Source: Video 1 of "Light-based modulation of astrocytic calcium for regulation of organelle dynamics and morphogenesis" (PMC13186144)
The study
The authors expose cultured primary rat cortical astrocytes to light from a microscope mercury lamp, film calcium, and study how calcium relates to organelle transport and to the growth of astrocyte processes.

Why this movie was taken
It compares astrocyte calcium without and with a brief lamp exposure. The cells express the calcium sensor GCaMP6f (brighter when calcium rises). Top row, "Resting": no lamp stimulation. Bottom row, "Local": the authors' name for their 4-s lamp protocol (7.3–9 mW, GFP filter, excitation 450/50 nm); the same field appears to be shown in both rows. Left, grey: a still maximum projection of the GCaMP6f signal over about 4 min. Right, green: the time-lapse, with white outlines that the caption does not explain. Frames were taken every 0.5 s; the printed clock runs from 0 to 249 s. The exact moment of the lamp exposure relative to the clock is not stated. Scale bar 10 µm.

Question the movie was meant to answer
How does calcium activity in the astrocyte, in place and time, compare between the resting and the lamp-exposed recordings?

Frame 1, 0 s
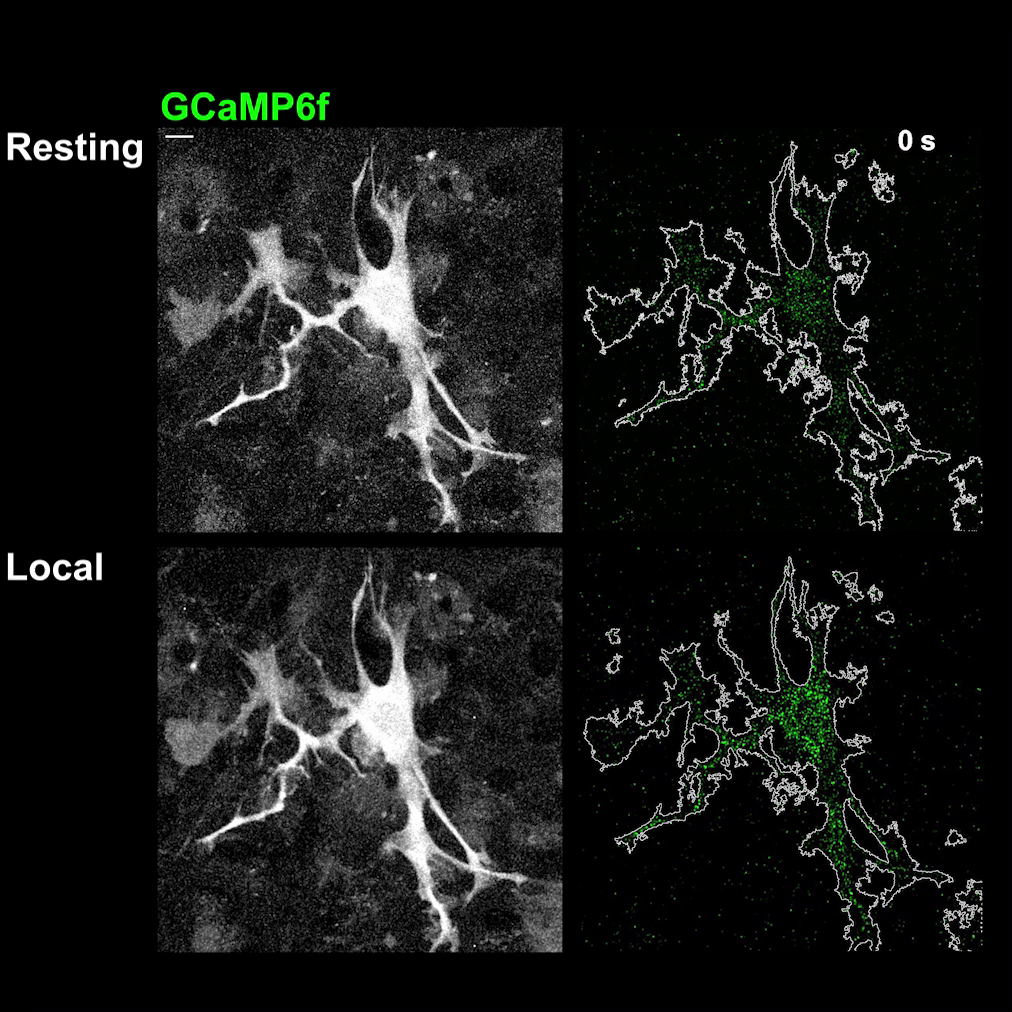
The system is a cultured cortical astrocyte with a broad soma and several branching processes, surrounded by fainter cells that probably express less sensor or hold less calcium. Astrocytes do not fire action potentials like neurons, and much of their signalling runs through calcium. Pumps keep cytosolic calcium near 100 nM. From other work, brief rises come from IP3-receptor release from the ER, often in soma-wide events, and from plasma-membrane entry or mitochondrial efflux, often as small transients confined to processes. Such rises can alter motor-driven organelle transport and the actin that shapes processes. The experiment asks whether a 4-s lamp exposure changes where and when calcium rises; how light would do this is open, with photochemical oxidants or light-sensitive channels as possibilities.

At 0 s the resting cell is quiet: GCaMP6f is dim, strongest in the soma, where greater thickness also adds signal, and no process stands out as a hotspot. In the lamp-exposed recording, the soma, the long process below it and the thin side branch are already brighter, with no sharp wavefront. This may be an early lamp response or a higher baseline; with the exposure time unknown, one frame cannot decide. The grey projections pool four minutes, so they show the cell's shape rather than its present calcium.

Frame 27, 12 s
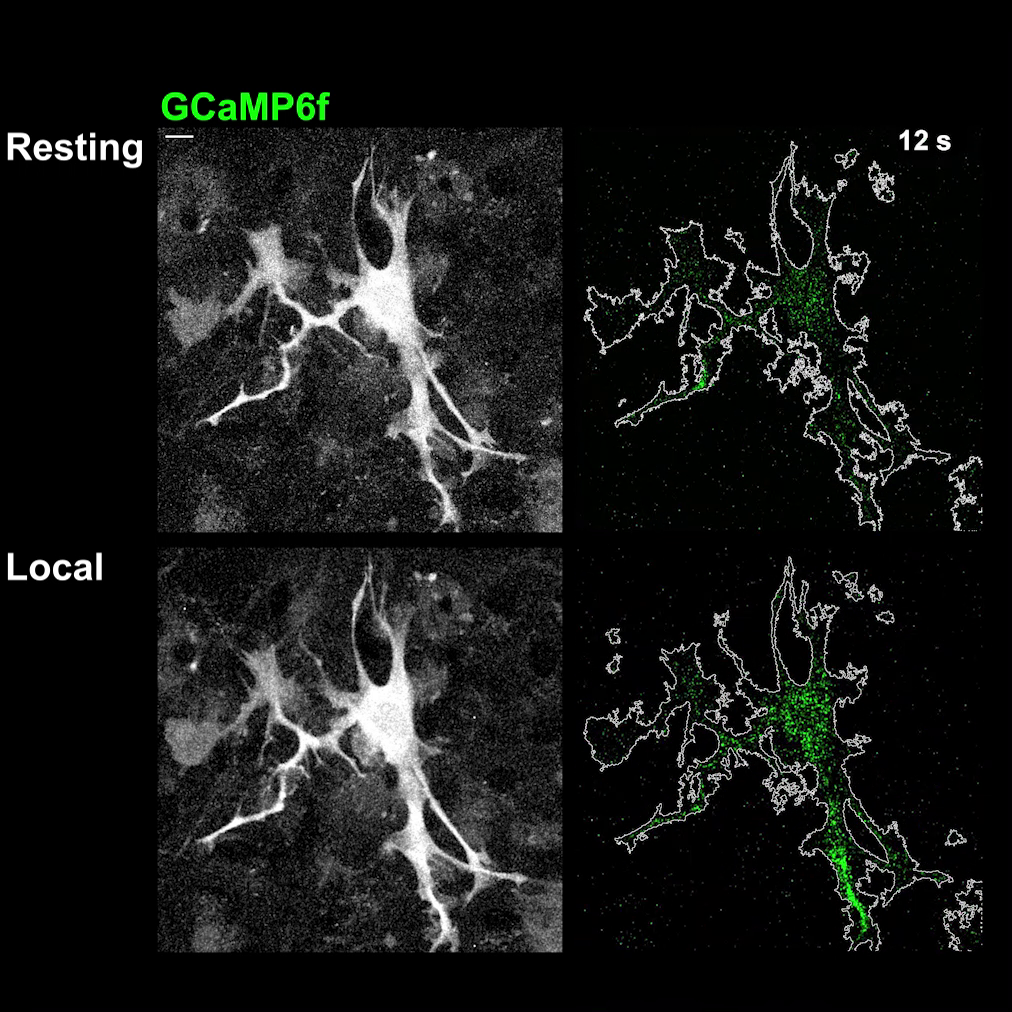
The lamp-exposed astrocyte is launching a calcium event in the far part of its long lower process, away from the soma. GCaMP6f brightens over the last 15 µm or so at about 9–10 s, stays confined there for nearly 3 s, then at 12 s jumps toward the wider middle, covering roughly 30 µm, while the soma stays nearly constant. Calcium therefore starts in the process rather than flowing out from the cell body. A thin process has much membrane and ER around little cytosol, so modest entry or release raises calcium steeply there. A jump after a delay suggests regenerative release, probably IP3 receptors sensitised by calcium, though entry or separate ignition of the middle could contribute. The swelling of the neighbouring lower branch also fires briefly at 10–11 s.

The resting cell makes weaker, brief events of its own: in a thin offshoot beyond the lower swelling (3 s), at the far end of the main process (5–6 and 10 s), in the outer side branch (6 s) and at its bend (12 s). Its far main process is where the lamp-exposed event begins, so that site works without the lamp; strength and spread differ. The lamp-exposed soma's steady brightness makes a brief early transient less likely, but a raised baseline or sustained response remains possible.

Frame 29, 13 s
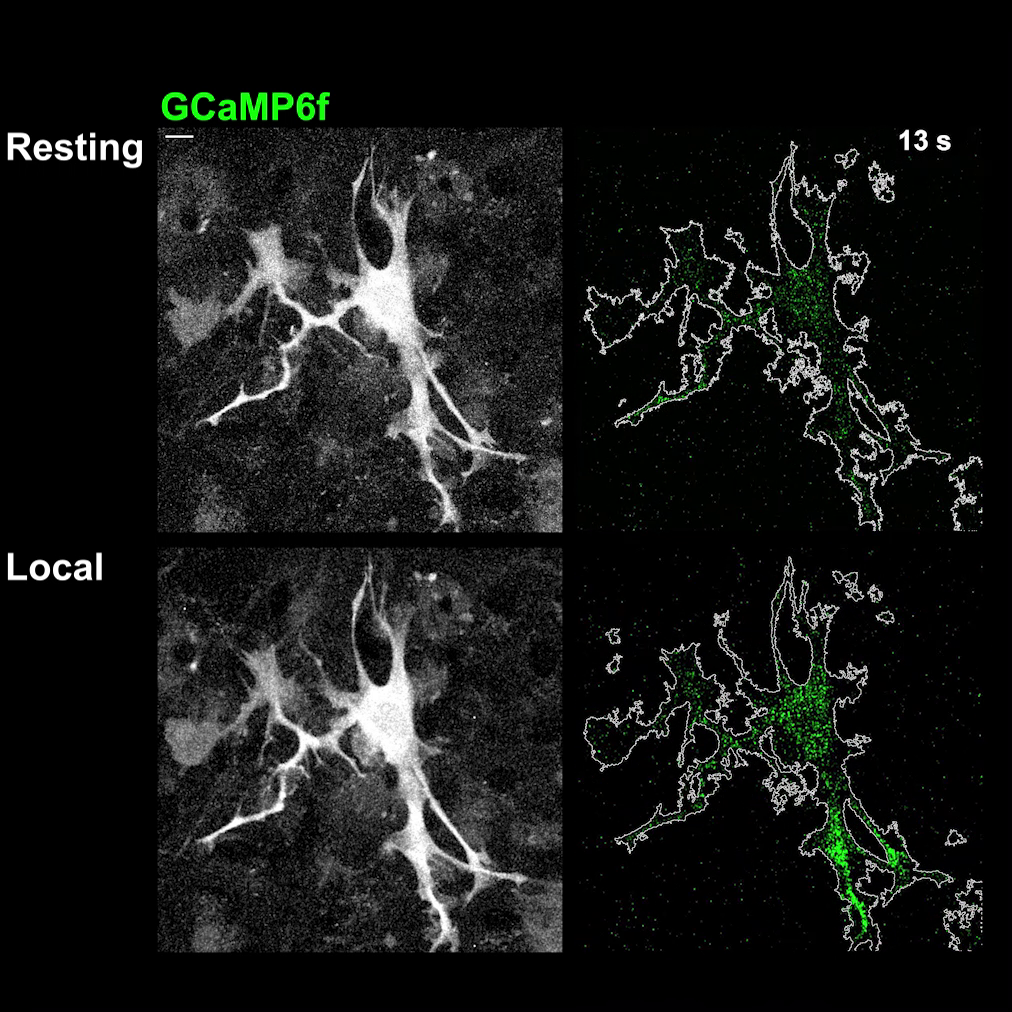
The lamp-exposed astrocyte re-fires its second active calcium site. The swelling on the neighbouring lower branch, whose brief 11-s event had fallen back by 12 s, brightens sharply again by 13 s, now more strongly and with the thin stretch leading into it. The main lower process stays elevated from its thin end to the wider part nearer the soma, so this event is sustained and broader. The two sites lie roughly 20 µm apart with a dim gap between them. Buffered calcium diffuses only several micrometres in a second, so simple spillover is unlikely. The swelling's first event came before the main event reached the middle of its process, so separate initiation in primed branches fits best; a common trigger is possible but unproven. The soma does not join in, perhaps because its larger volume dilutes calcium or release there stays below threshold.

In the resting cell, the side-branch signal shifts outward within half a second and is already fading by 13 s, consistent with a small event quickly cleared by pumps and buffers. The contrast is thus in duration, extent and strength; whether the lamp causes it remains unresolved.

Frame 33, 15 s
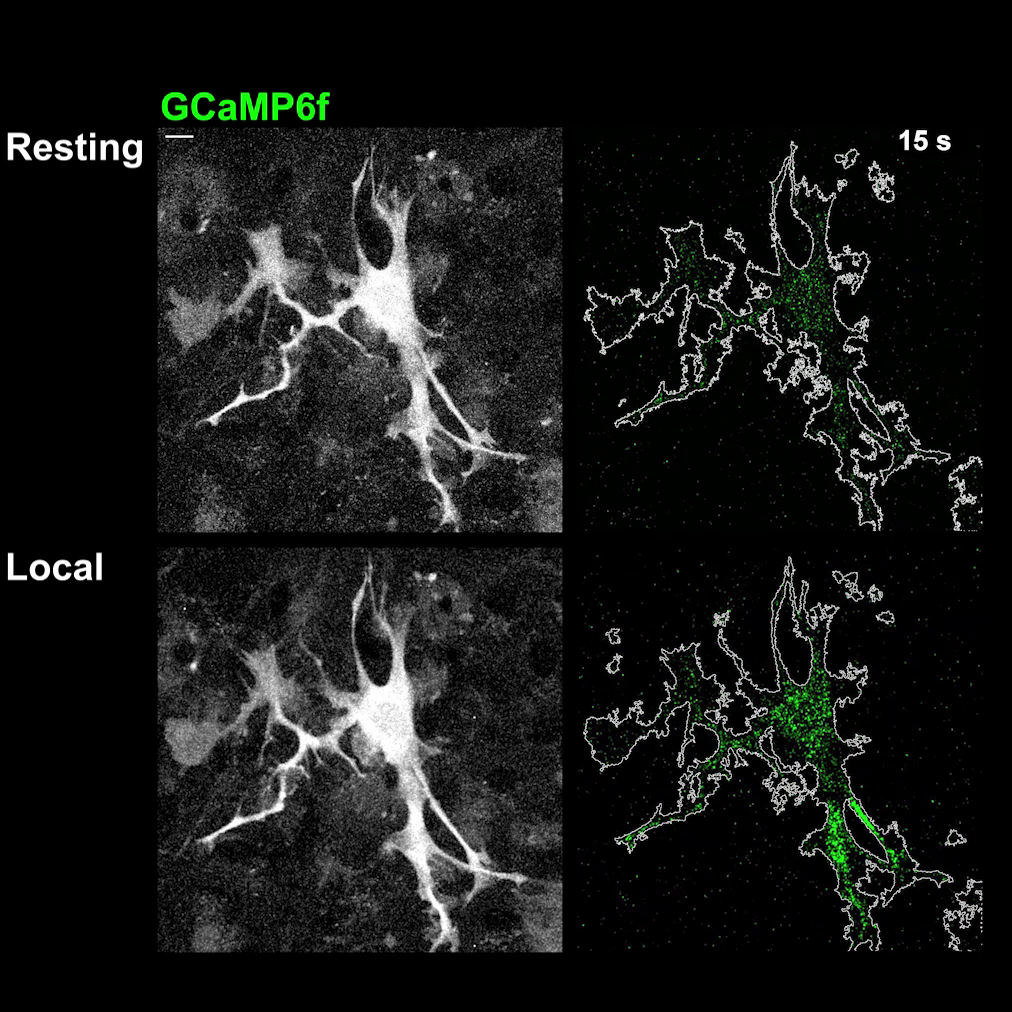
The lamp-exposed astrocyte is carrying calcium inward along its neighbouring lower branch as a travelling wave. GCaMP6f brightens first in the swelling, then along the thin shaft by 14 s, and by 15 s it is strongest at the shaft's soma-facing end while the swelling has dimmed. The front covers about 25 µm in about 1.5 s, roughly 16 µm/s, near the low end of the 15–27 µm/s reported for calcium waves in cultured astrocytes and slices [PMC9856934]. A moving front with recovery behind it fits release sites, probably IP3 receptors, triggering the next ones and then closing as pumps clear calcium; diffusion alone would blur and weaken the peak.

This inward direction argues against a wave arriving through the shared base near the soma. Local initiation, or passage through the fine cross-branch, remains possible. The main process also fades at its far end while staying elevated nearer the soma. The soma still shows no clear rise, so neither event has recruited it. The resting cell stays quiet as its side-branch signal fades further.

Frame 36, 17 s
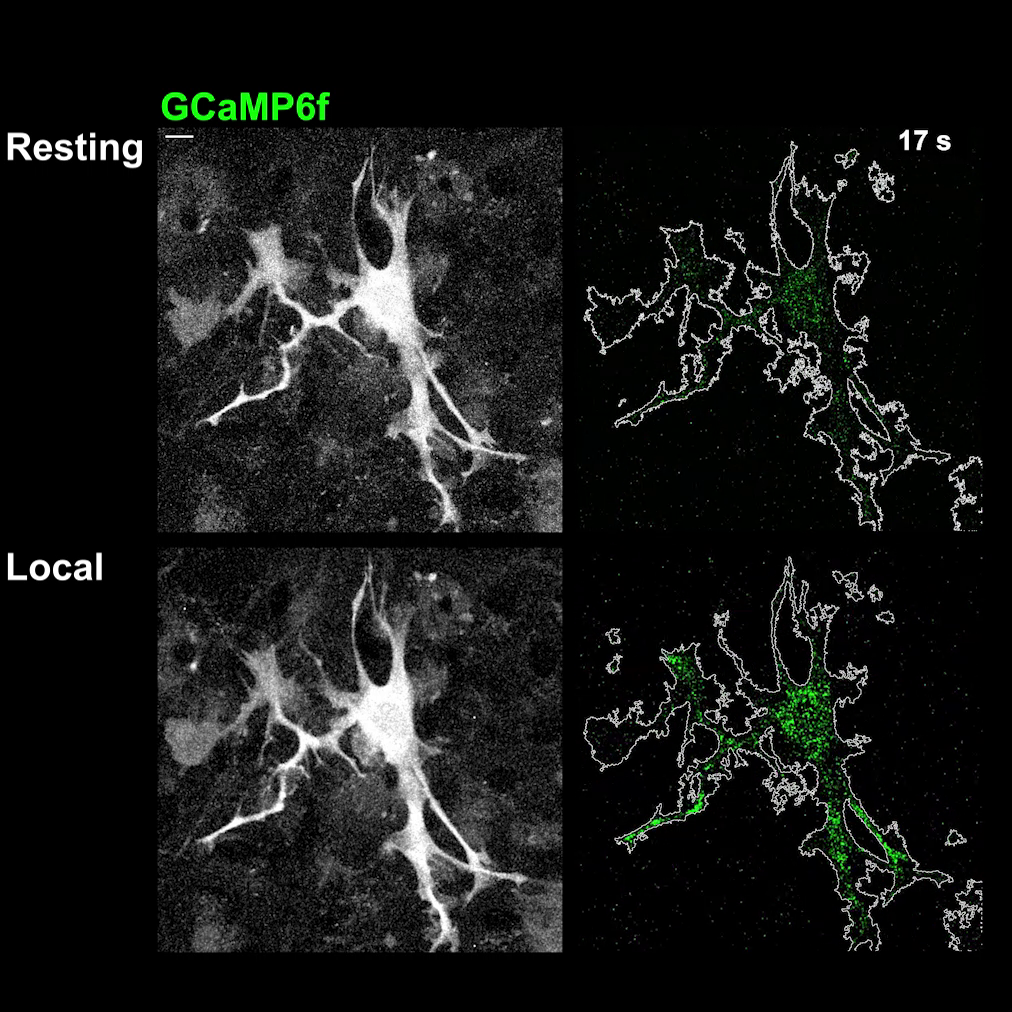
The lamp-exposed astrocyte is now starting calcium events in processes on the opposite side of the soma while the lower ones decline. In the thin side branch, GCaMP6f rises along the far end by about 16 s, then the bend brightens abruptly by 17 s, as does the outer edge of the broad process beyond the branch point. The stretch joining these two sites stays only weakly raised, so they probably ignite separately, perhaps primed by shared IP3 or a common stimulus. The resting cell's small event arose at this same bend, suggesting a favoured site, perhaps rich in ER or entry channels. There, the resting cell remains quiet.

The main lower process fades as calcium is cleared. In its neighbour, the signal shifts back outward and the swelling re-brightens around 16 s before weakening. That quick return weakens my simple wave with closed sites behind it; renewed release or membrane entry is possible. The soma still shows no clear surge.

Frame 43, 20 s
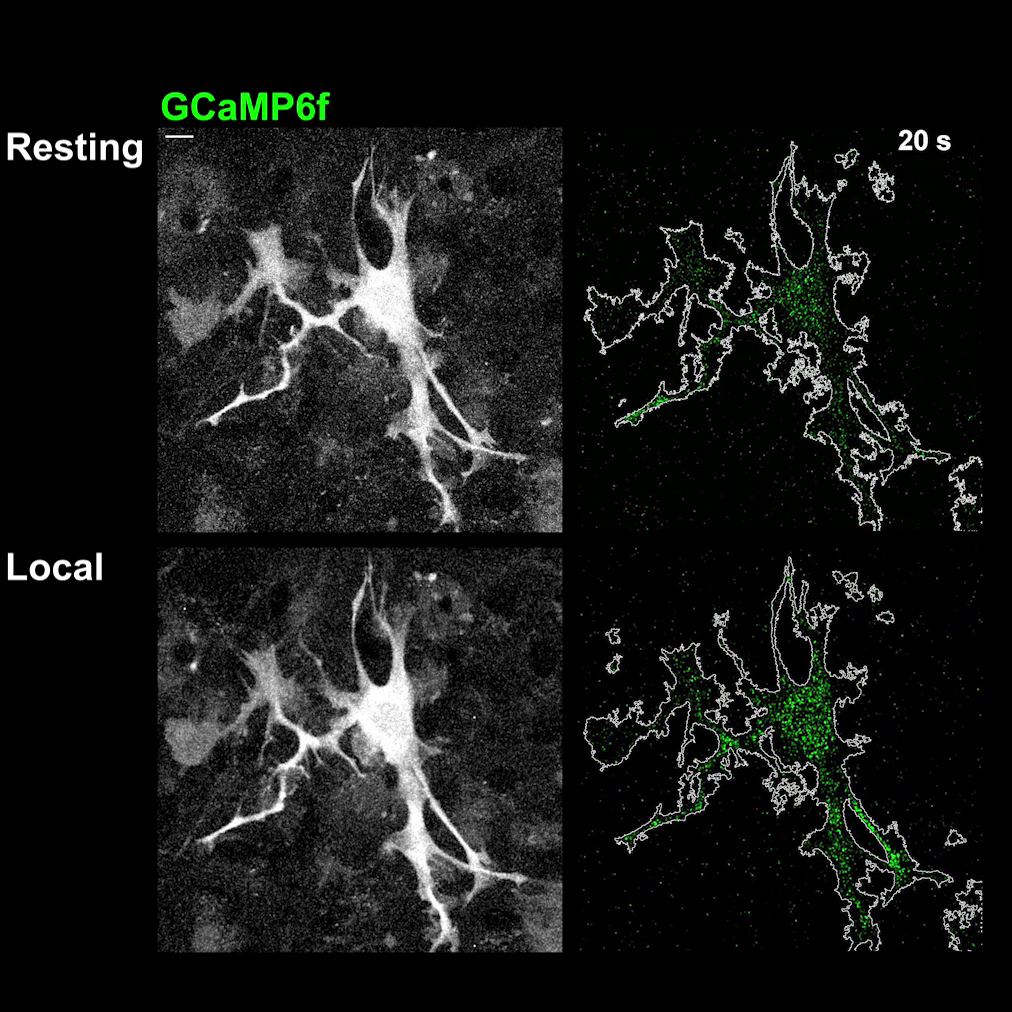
The lamp-exposed astrocyte is passing calcium activity from branch to branch while individual branches fire repeatedly. In the side branch, GCaMP6f shifts outward from the bend, peaks along the far end near 18 s and fades by 19 s. In the broad process beyond the branch point, the signal moves from the outer edge inward toward the narrow neck over about 1 s, then fades. Neither wave continues as a clear surge in the soma, so they probably fail where the process widens or joins others.

The neighbouring lower branch dims by 18 s, then re-ignites at 19 s, this time first in the soma-facing shaft and half a second later in the swelling; by 20 s the shaft has weakened while the swelling stays bright. At 13–15 s the swelling led, so this branch can fire from either end. The swelling has now risen four times in about 9 s, so its stores are not exhausted. Such fast repeats suggest quickly recovering release sites, perhaps helped by membrane entry.

The resting cell starts a weaker event near its side-branch tip, spreading slightly inward by 20 s. The same branch is thus active without the lamp, which cautions against crediting the lamp for every event there.

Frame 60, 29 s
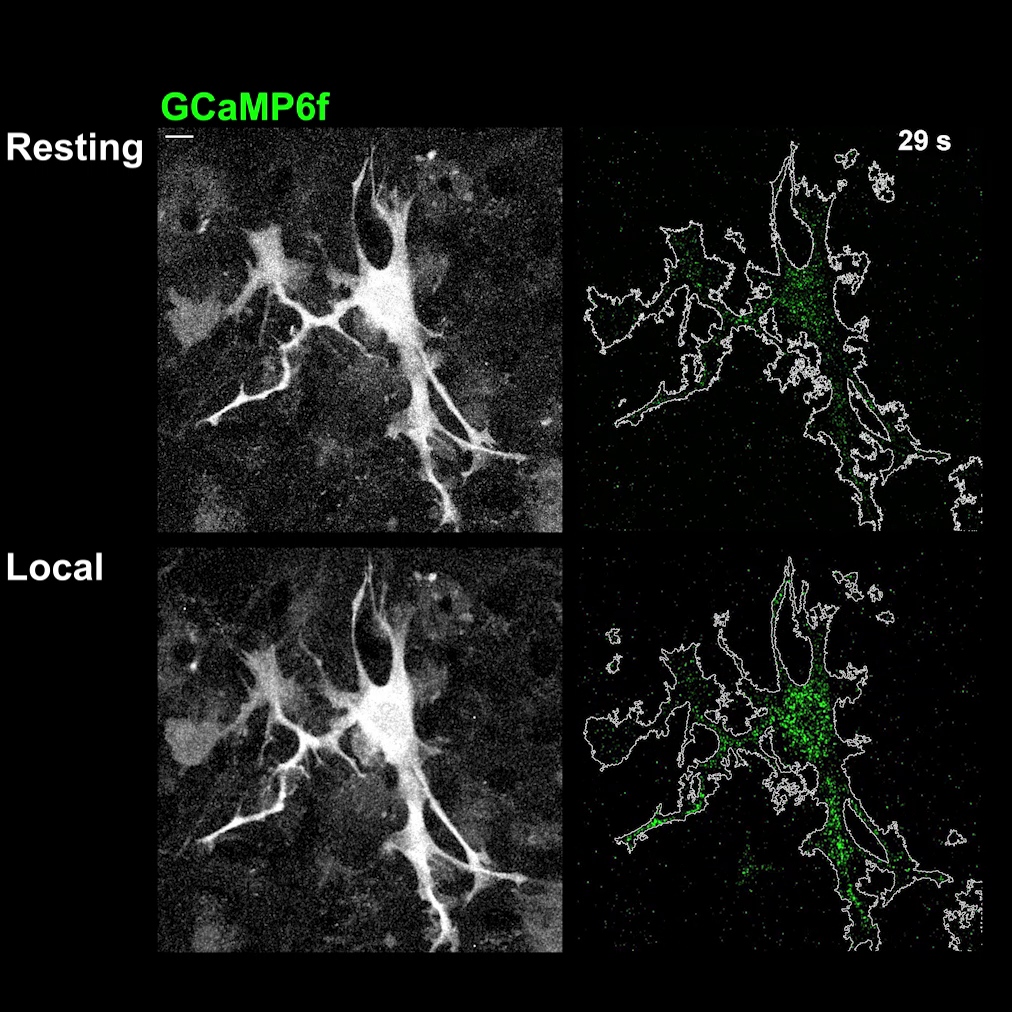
The lamp-exposed astrocyte keeps its branches firing on separate schedules and adds its thin upper process. GCaMP6f flares along a stretch near that process's tip from 27 s, peaks at 28 s and is nearly gone by 29 s, so a local source there opens and is cleared within about 2 s. In the side branch, the far end and bend peak together at 22–23 s, the bend flares again at 24–25 s, and the far end keeps flickering through 29 s. Meanwhile the neighbouring lower branch, so active before, falls quiet by about 23 s and stays weak, perhaps because its stores or IP3 ran down, or its entry channels closed. The main lower process begins a modest rise in its middle at about 27 s, still growing at 29 s.

Such independent timing argues against a single cell-wide pacemaker; each branch probably has its own balance of release, entry and clearance. The soma remains bright without a clear surge.

A small patch outside the outlined cell lights at 23 s and again at 29 s, probably a neighbour's fine process. The resting cell's tip event is gone by 22 s, and no new one follows.

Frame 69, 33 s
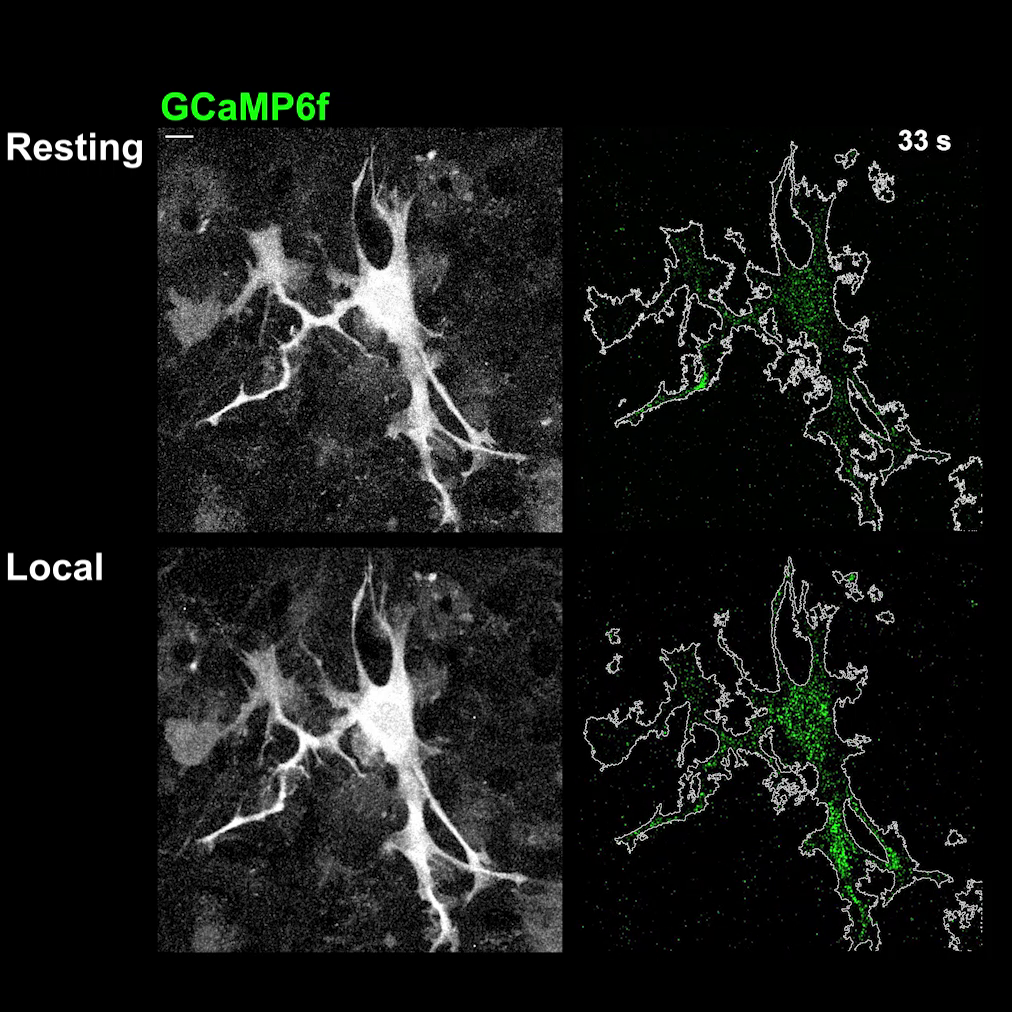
The lamp-exposed astrocyte keeps its main lower process active while its neighbouring branch recovers. In the main process, GCaMP6f peaks toward the far end at about 30 s, then fades there within a second or two, while the middle stays elevated through 33 s. Release or entry in the middle probably still keeps pace with clearance. The neighbouring branch's swelling, weak since 23 s, brightens again at 33 s, so its silence was reversible; refilling stores or release sites recovering from inactivation could explain this. The side-branch bend flares at 30 s and falls back by 31 s. The soma shows no clear surge.

The resting cell starts a new event in the outer side branch at 32 s, and by 33 s the hotspot lies at the bend, roughly 15 µm closer to the soma. Such a quick shift fits a fast inward wave or separate ignition better than diffusion. This second event at the bend strengthens the idea of a favoured site that works without the lamp; the lamp-exposed cell has so far differed in larger, longer events and in more branches firing within seconds of each other.

